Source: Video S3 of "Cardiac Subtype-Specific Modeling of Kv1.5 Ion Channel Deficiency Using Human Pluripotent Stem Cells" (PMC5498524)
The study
The authors use CRISPR/Cas9 to disrupt KCNA5, the gene for the potassium channel Kv1.5, in human induced pluripotent stem cells (line F1). They turn mutant and matching wild-type cells into ventricular-like or, by adding retinoic acid for two days, atrial-like heart muscle cells, and compare their electrical behaviour.

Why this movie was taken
It shows living atrial-like cells carrying the homozygous frameshift deletion (KCNA5fs/fs), dissociated and replated after differentiation. A separate movie shows the wild-type counterpart; this file has a single panel with mutant cells only. The image appears to be transmitted light, probably phase contrast; no fluorescent marker is described, and the magenta tint is not explained as a marker. No drug or electrical stimulation is mentioned for it. The frame interval and the age of the culture are not stated. The printed scale bar reads 100 pixel; its size in µm is not given.

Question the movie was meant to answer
Do the replated mutant cells move on their own, and if so, where, how often and how regularly?

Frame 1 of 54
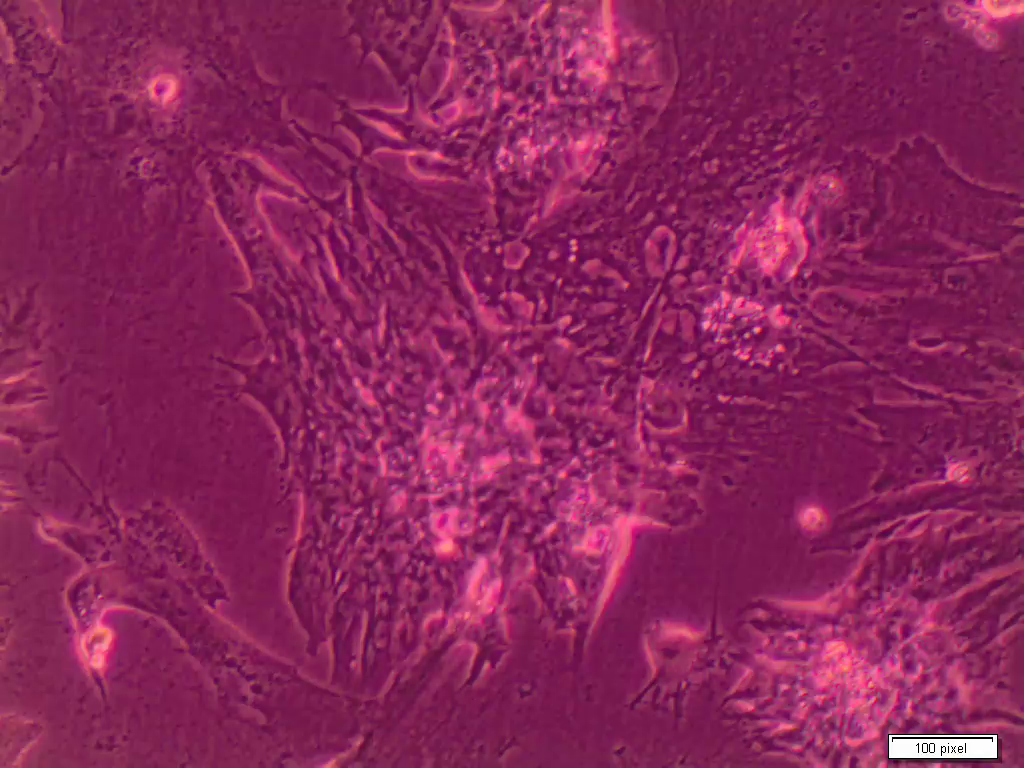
The replated KCNA5fs/fs cells have re-attached and gathered into multicellular clusters: a large central patch, thick and granular in its middle, fans out into aligned, elongated cells, with smaller clusters above it and toward the lower right. Flat, spread cells and bare substrate lie between them. Without a marker I cannot say which cells are cardiomyocytes; the thin, spread ones may be non-muscle cells, and the few rounded, refractile ones are probably loosely attached or dying.

In heart muscle generally, stem-cell-derived cardiomyocytes depolarise spontaneously, calcium enters and triggers further release from the sarcoplasmic reticulum, and myosin pulls on actin until calcium is pumped away. Gap junctions can pass the impulse between neighbours, so a connected patch can twitch as a unit. Kv1.5 carries the ultra-rapid potassium current, I_Kur, which helps repolarise human atrial cells; losing it would be expected to prolong the action potential rather than remove the contractile machinery.

The movie asks whether these mutant cells still move by themselves, where, and how regularly. One still frame cannot show whether the patch is relaxed or mid-contraction, so it serves as the reference. Any twitch should displace the dense patch and tug on its attached edges. Motion alone will not report voltage or the missing current.

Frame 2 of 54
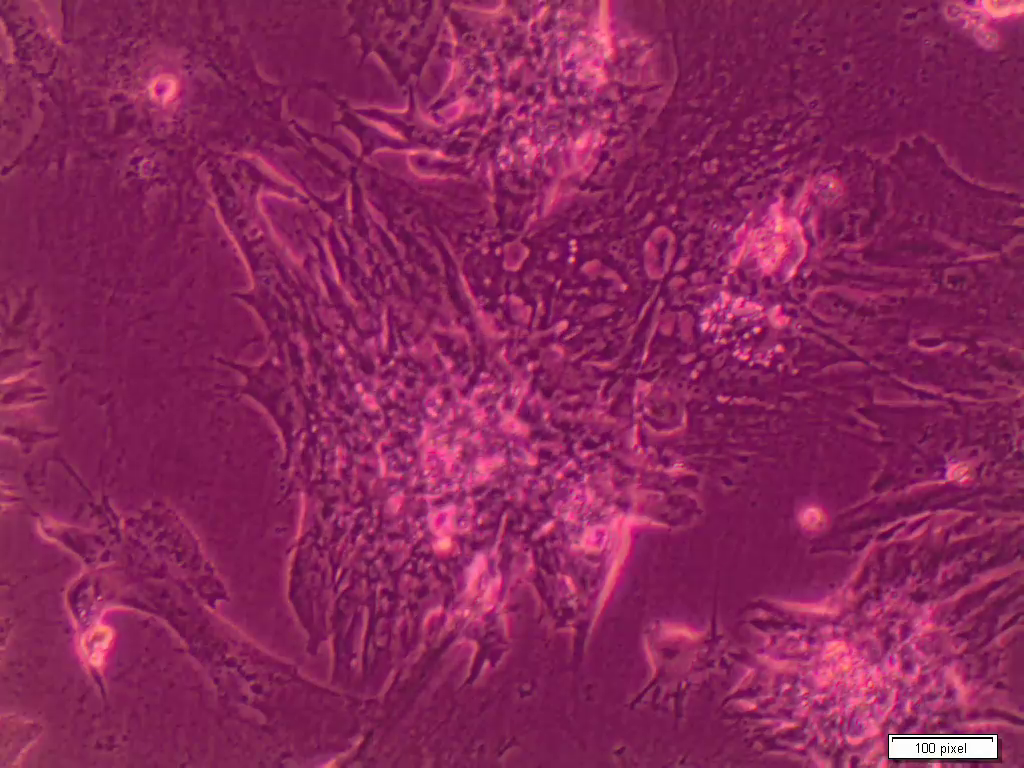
The central patch contracts between these two frames, and it does not contract alone: the upper and lower-right clusters shorten in the same frame step. In the patch, cells above the thick core, including many of the aligned, elongated ones, are drawn down, those below it up, and those on its right side inward. Each neighbouring cluster is drawn toward its own middle, which neither stage drift nor a passive tug from the central patch would produce. A small refractile cell group lying apart at the lower left twitches too, while the rounded cells on bare substrate stay put. The core brightens slightly, probably because it thickens as it shortens.

Underneath, myosin is probably pulling on actin after a calcium rise. Because separate clusters act within one frame step, a shared impulse probably reaches them all, plausibly through gap junctions and the thin cells between them. No stimulus is described, so this looks spontaneous. Relaxation and a repeat are needed before calling it a beat.

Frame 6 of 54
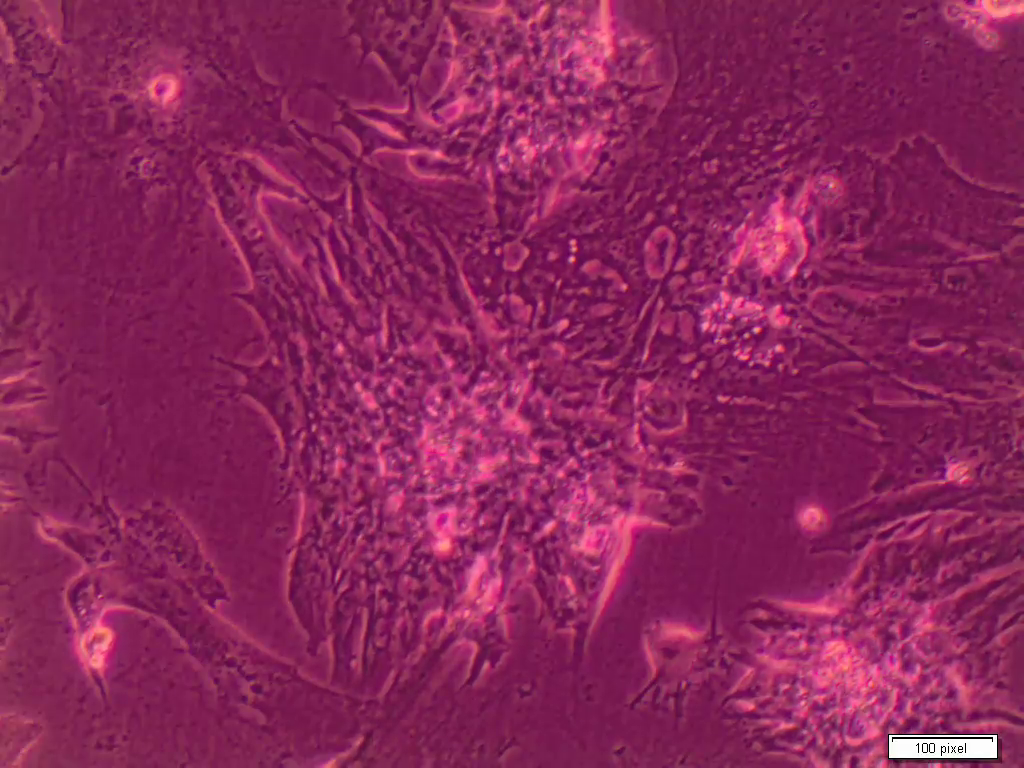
The central patch completes its contraction and begins to let go within these four frame steps. The inward shortening deepens a little to a peak near frame 4, when the thick core has lost roughly 6% of its projected area, and by frame 6 about a third of the shortening has been given back: cells along the upper border move up again and the bright body in the lower core moves back down. The upper and lower-right clusters peak at about 5% area loss and loosen on the same schedule. The small refractile group at the lower left is already back in place.

Calcium has probably passed its peak and is being pumped back into the sarcoplasmic reticulum or out of the cell, so cross-bridges detach and the stretched, anchored cells recoil. The top of the contraction is rounded and brief, which argues against a lasting shift in resting position. Matching time courses in three separate clusters support one shared trigger. A repeat is still needed to show rhythm, and without a wild-type comparison the duration says nothing about I_Kur.

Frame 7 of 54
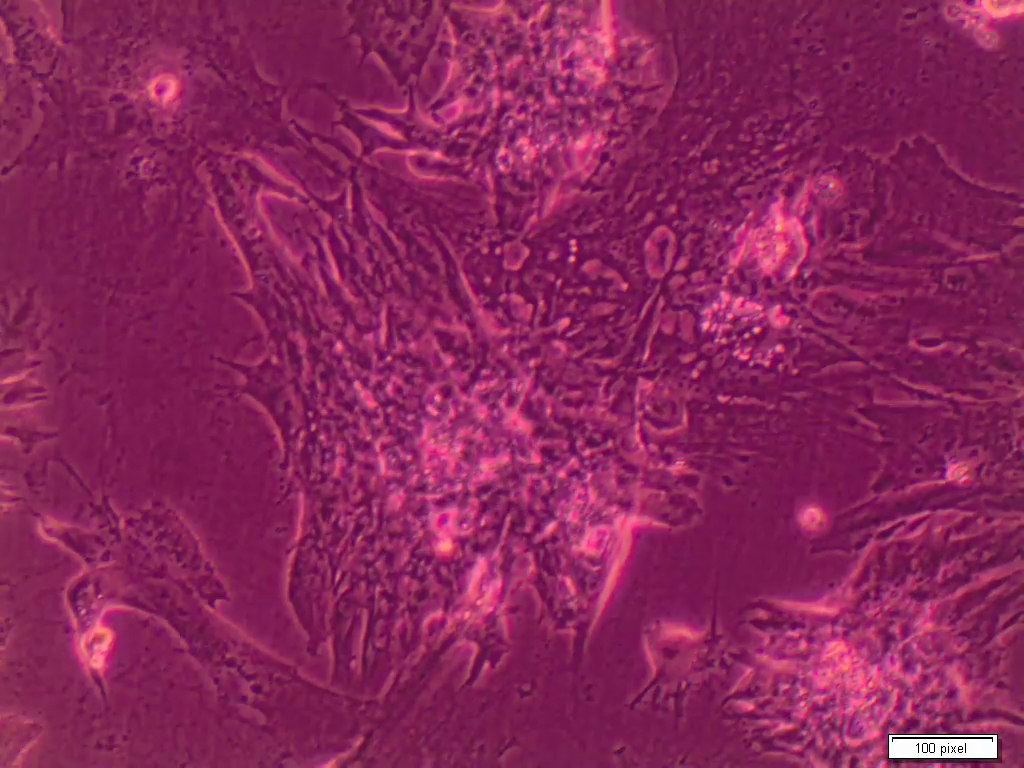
The central patch is clearly relaxing. Cells along the upper border of the thick core move up and away from it, those on the right side and the bright body in the lower core move back outward, and by this frame less than half of the peak shortening remains. The upper and lower-right clusters spread outward from their own middles by a similar fraction. The rounded cells on bare substrate do not move, so this is tissue recoil rather than stage drift or a focus change.

Calcium is probably being cleared, cross-bridges are detaching, and the cells stretched against the anchored rim are springing back. Because all three clusters let go together, they were probably excited together and clear calcium at similar rates. The small refractile group at the lower left finished relaxing earlier, so the length of a twitch seems to differ between groups, perhaps because that group is smaller or loaded differently. A second inward pull is needed to show rhythm, and nothing here isolates the missing Kv1.5.

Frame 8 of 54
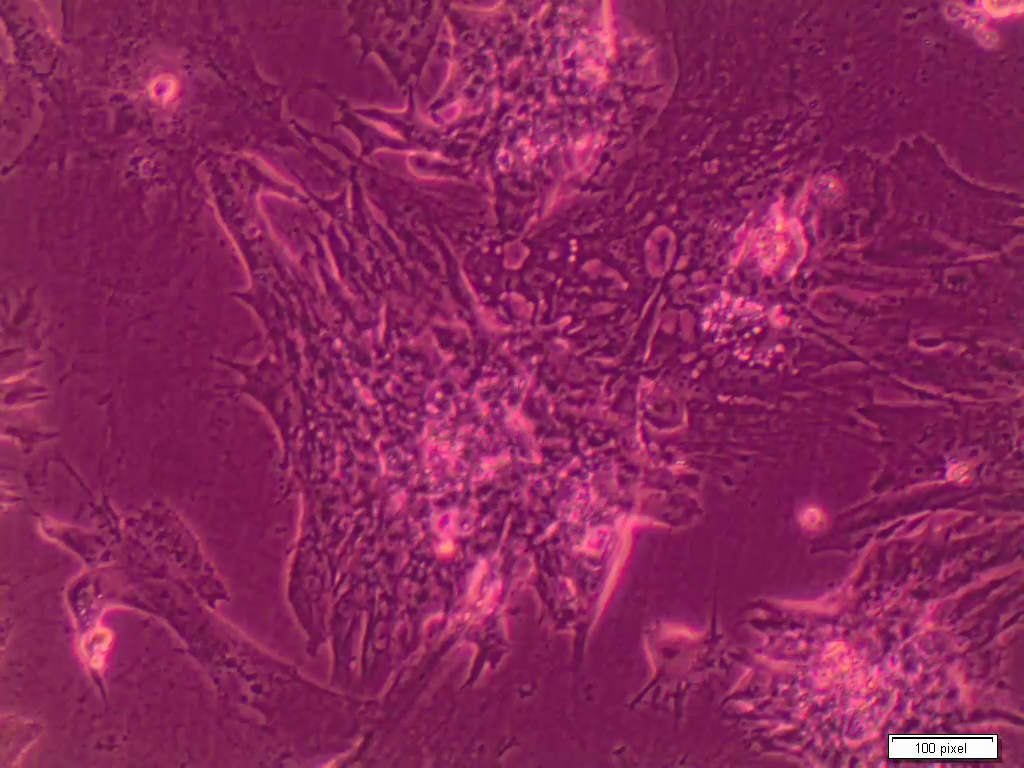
The central patch relaxes fastest in this step and is nearly back at rest, with only about a tenth of its peak shortening left. Cells above the thick core move up and away from it, the bright body and the cells around it settle down and outward, and the taut right-hand edge returns to its place. The upper and lower-right clusters complete their recoil at the same time.

The patch now lies slightly wider than in frame 1, which means that frame 1 had already caught the very start of the pull. Calcium is probably low again, so most cross-bridges have detached and the anchored, stretched cells have pulled the core back out. The shortening was therefore a reversible twitch rather than a new resting position. Its rise took about two frame steps and its recoil three to four, as expected when calcium is released faster than it is removed. A second pull is still needed to show rhythm, and nothing here isolates the effect of losing Kv1.5.

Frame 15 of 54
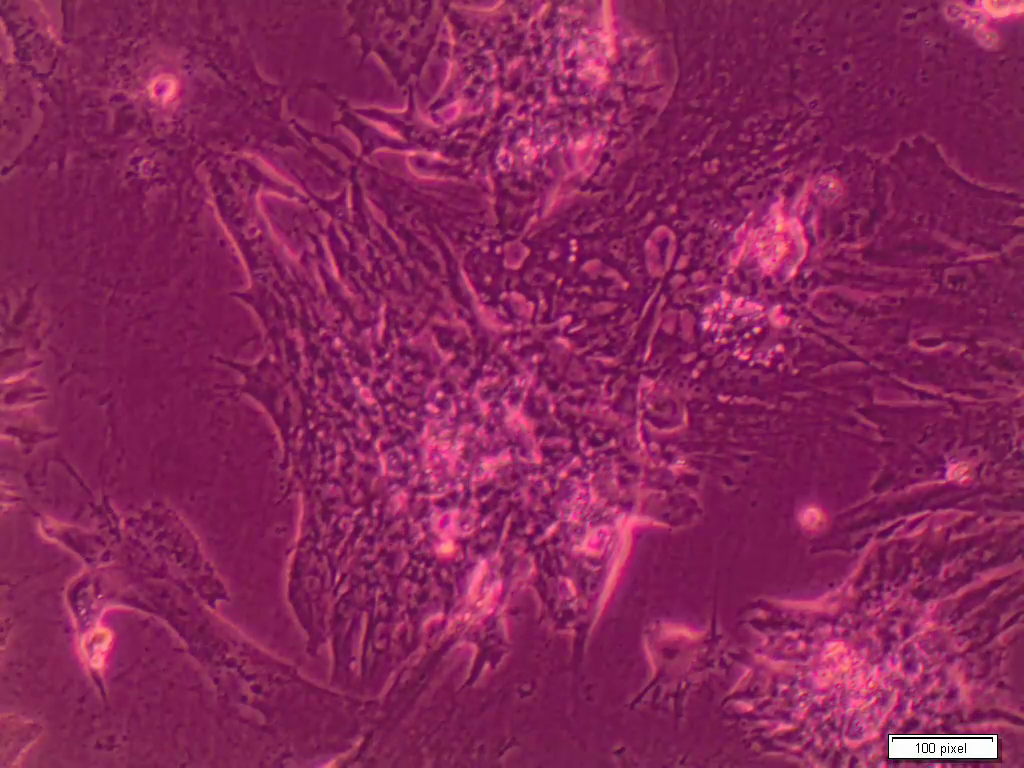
The central patch is quiet over these seven frame steps, with no second inward pull. The bright body in the lower core, the cells bordering the thick middle and the taut right-hand edge keep their positions, and the remaining texture changes are no larger than frame-to-frame flicker. The upper and lower-right clusters are also still. The outward settling seen up to frame 8 has therefore stopped, which fits a patch that has finished relaxing and is resting between beats.

In such a pause, cytosolic calcium is probably low and few cross-bridges are pulling. In spontaneously active cardiomyocytes generally, the membrane drifts back toward threshold during this time, a step that phase contrast cannot show. The stillness also argues against continuous fluttering or steady creeping of the patch. Rhythm remains unproven until another contraction appears, and without the frame interval the length of this pause says nothing about losing Kv1.5.

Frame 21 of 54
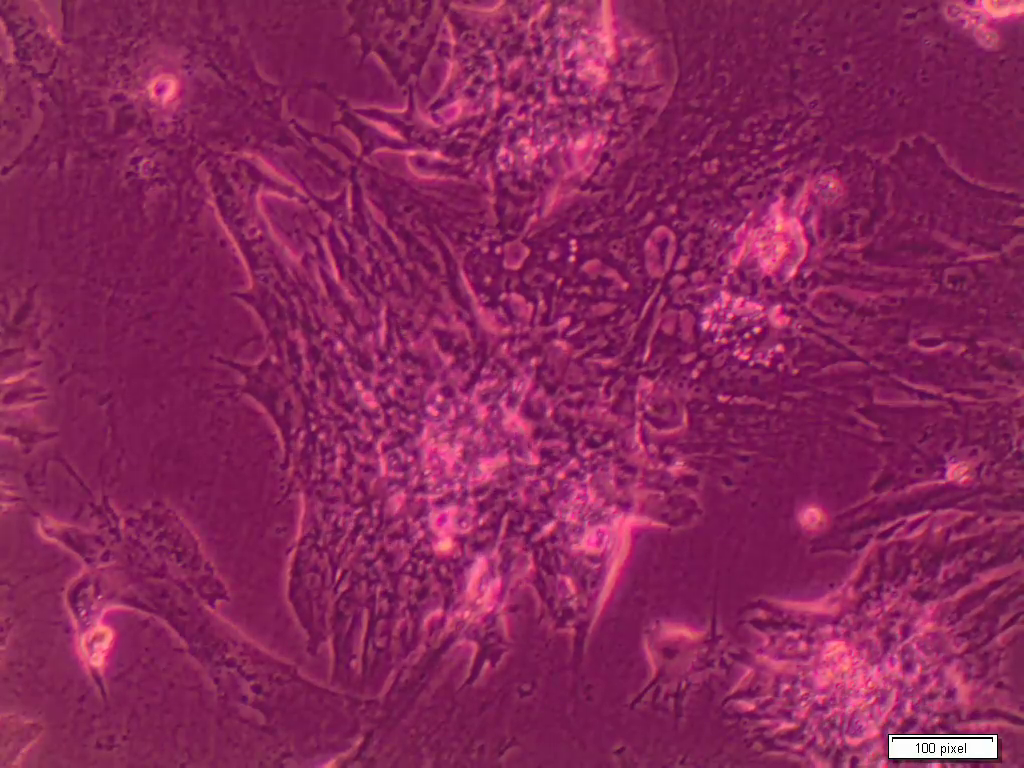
The central patch starts a second contraction at the end of this interval, after staying at rest through frame 20, and the other clusters start with it. By frame 21 the lower part of the patch has made nearly two thirds of the first beat's shortening, and the lower-right cluster and the small refractile group at the lower left have gone about as far. The upper part of the patch has made only about a third, and the upper cluster about a quarter. The rounded cells on bare substrate hold still, so this is not stage drift.

The membrane has probably reached threshold again without a stimulus, and the resulting calcium rise has re-engaged myosin. The staggered start suggests an impulse arriving from the lower side and spreading upward in about half a frame step, although regional differences in stiffness or load could also stagger the motion. The pulls lie about 19 to 20 frame steps apart; a single interval cannot show regularity. These KCNA5fs/fs cells can therefore contract repeatedly, but whether losing Kv1.5 alters the timing remains untested here.

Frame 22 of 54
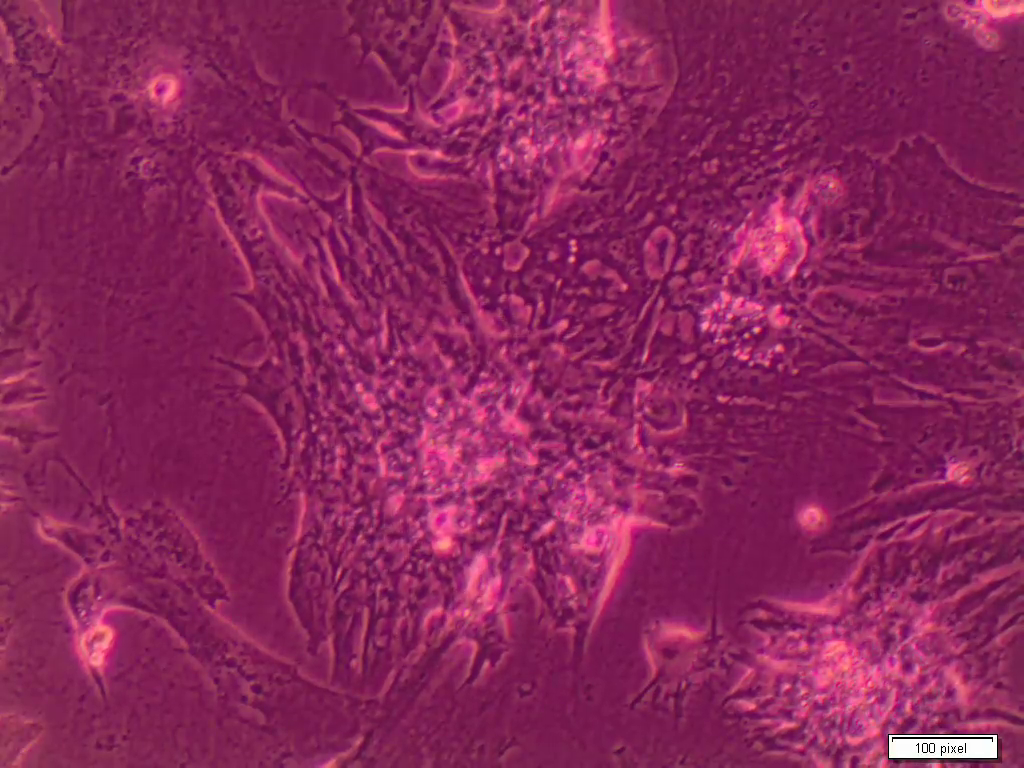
The central patch is still shortening in this step, from about half to over four fifths of its full contraction. Thin cells above the thick core move further down toward it and the bright body in the lower core moves further up and inward. The upper cluster, which lagged in frame 21, catches up, going from about a quarter to four fifths of its own shortening, and the lower-right cluster is almost fully drawn in.

Calcium is probably still rising or near its peak, so more cross-bridges attach and stretch the anchored rim. The late but rapid catch-up of the upper cluster fits an impulse that reached it last, after the lower part of the patch, and it shows that the clusters share one beat rather than firing independently. Gap junctions with the cells in between are the likely link, though neither voltage nor calcium is imaged. This repeats the fast rise of the first beat; an outward return is needed to complete it. No effect of losing Kv1.5 can be read from this step.

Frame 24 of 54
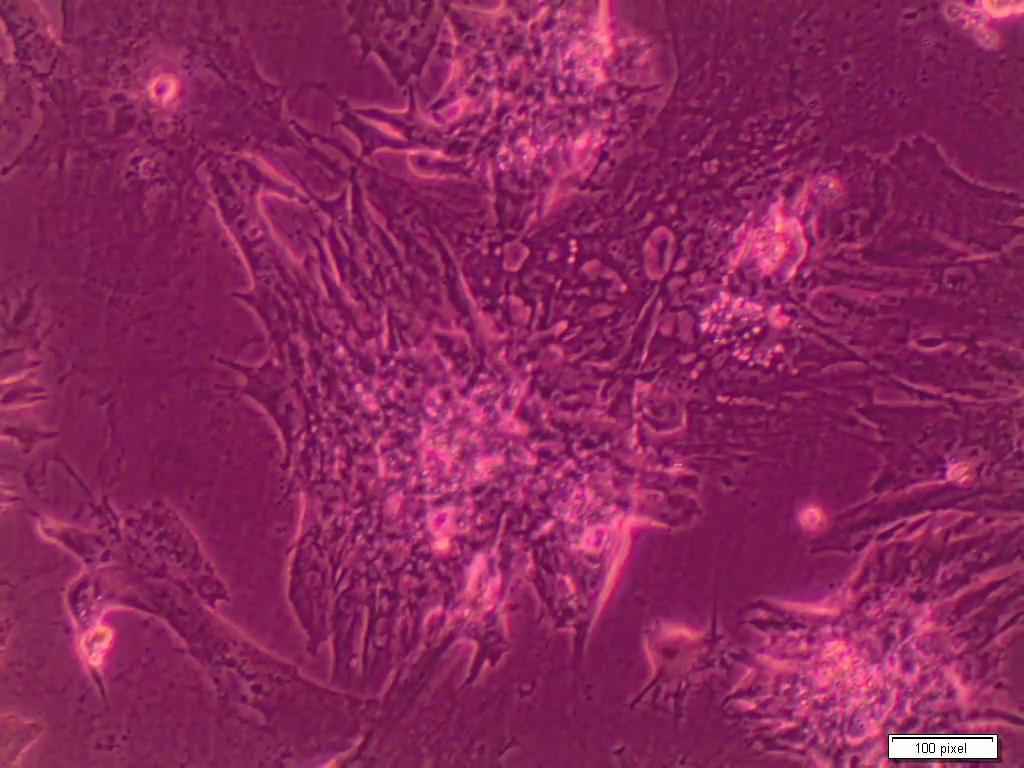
The central patch reaches the peak of its second contraction. Over these two frame steps the pull slows but continues, drawing the upper border a little further down and the bright body further inward, until the thick core has lost about 6% of its projected area, as in the first beat. The upper and lower-right clusters reach their peaks at about the same time, at roughly 5%, while the small refractile group at the lower left is already starting to let go.

Cross-bridge force is now probably balanced by the stretched, anchored rim, so little further shortening is possible even if calcium stays raised. The same peak in two successive beats suggests that a similar set of cells was recruited and that the calcium rise was similar each time. The rounded top is short, so it gives no sign of an unusual hold. Delayed repolarisation without Kv1.5 could lengthen it, but motion alone cannot show that.

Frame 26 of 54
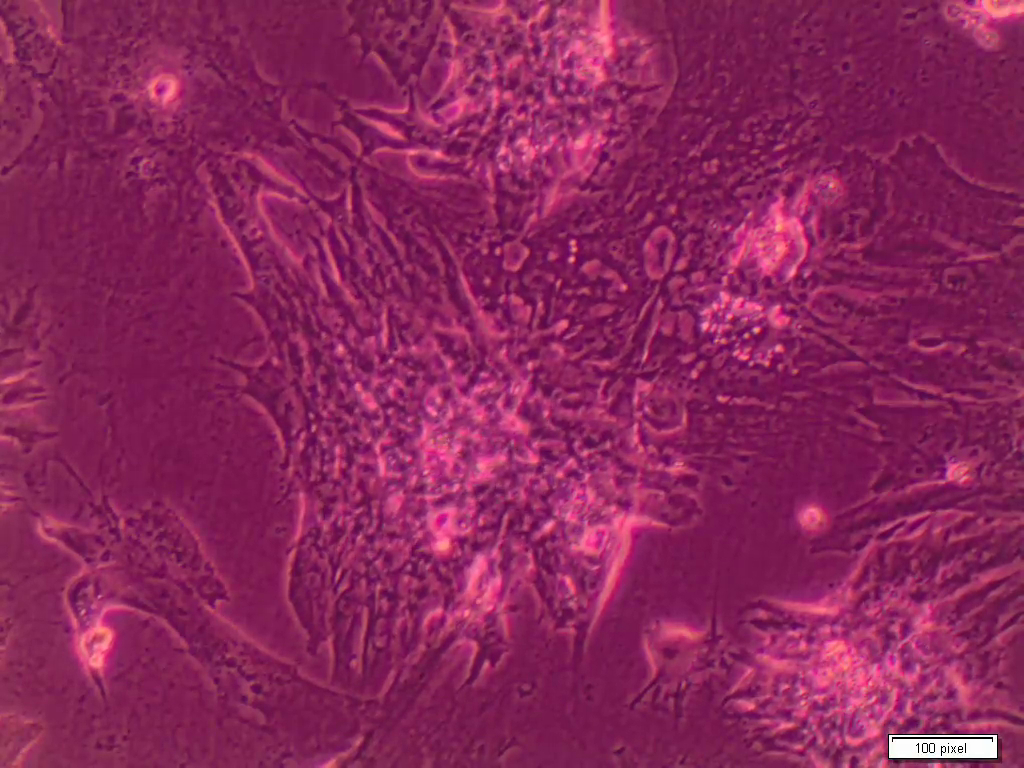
The central patch is loosening from its second contraction. It eases slightly by frame 25 and has given back about a quarter of its shortening by frame 26, with cells along the upper border moving up and the bright body in the lower core moving back outward. The upper and lower-right clusters loosen by a similar fraction. The right side of the patch lets go slightly before its upper and left sides, and the small refractile group at the lower left is already most of the way back.

Calcium is probably falling, so cross-bridges detach and the stretched cells begin to recoil. The loosening follows the onset by about five frame steps, close to the first beat, which suits a repeating contraction cycle shared by the whole set of clusters. The regional differences may reflect how strongly each part is anchored rather than different electrical timing. A fuller outward return is still needed to complete the second beat.

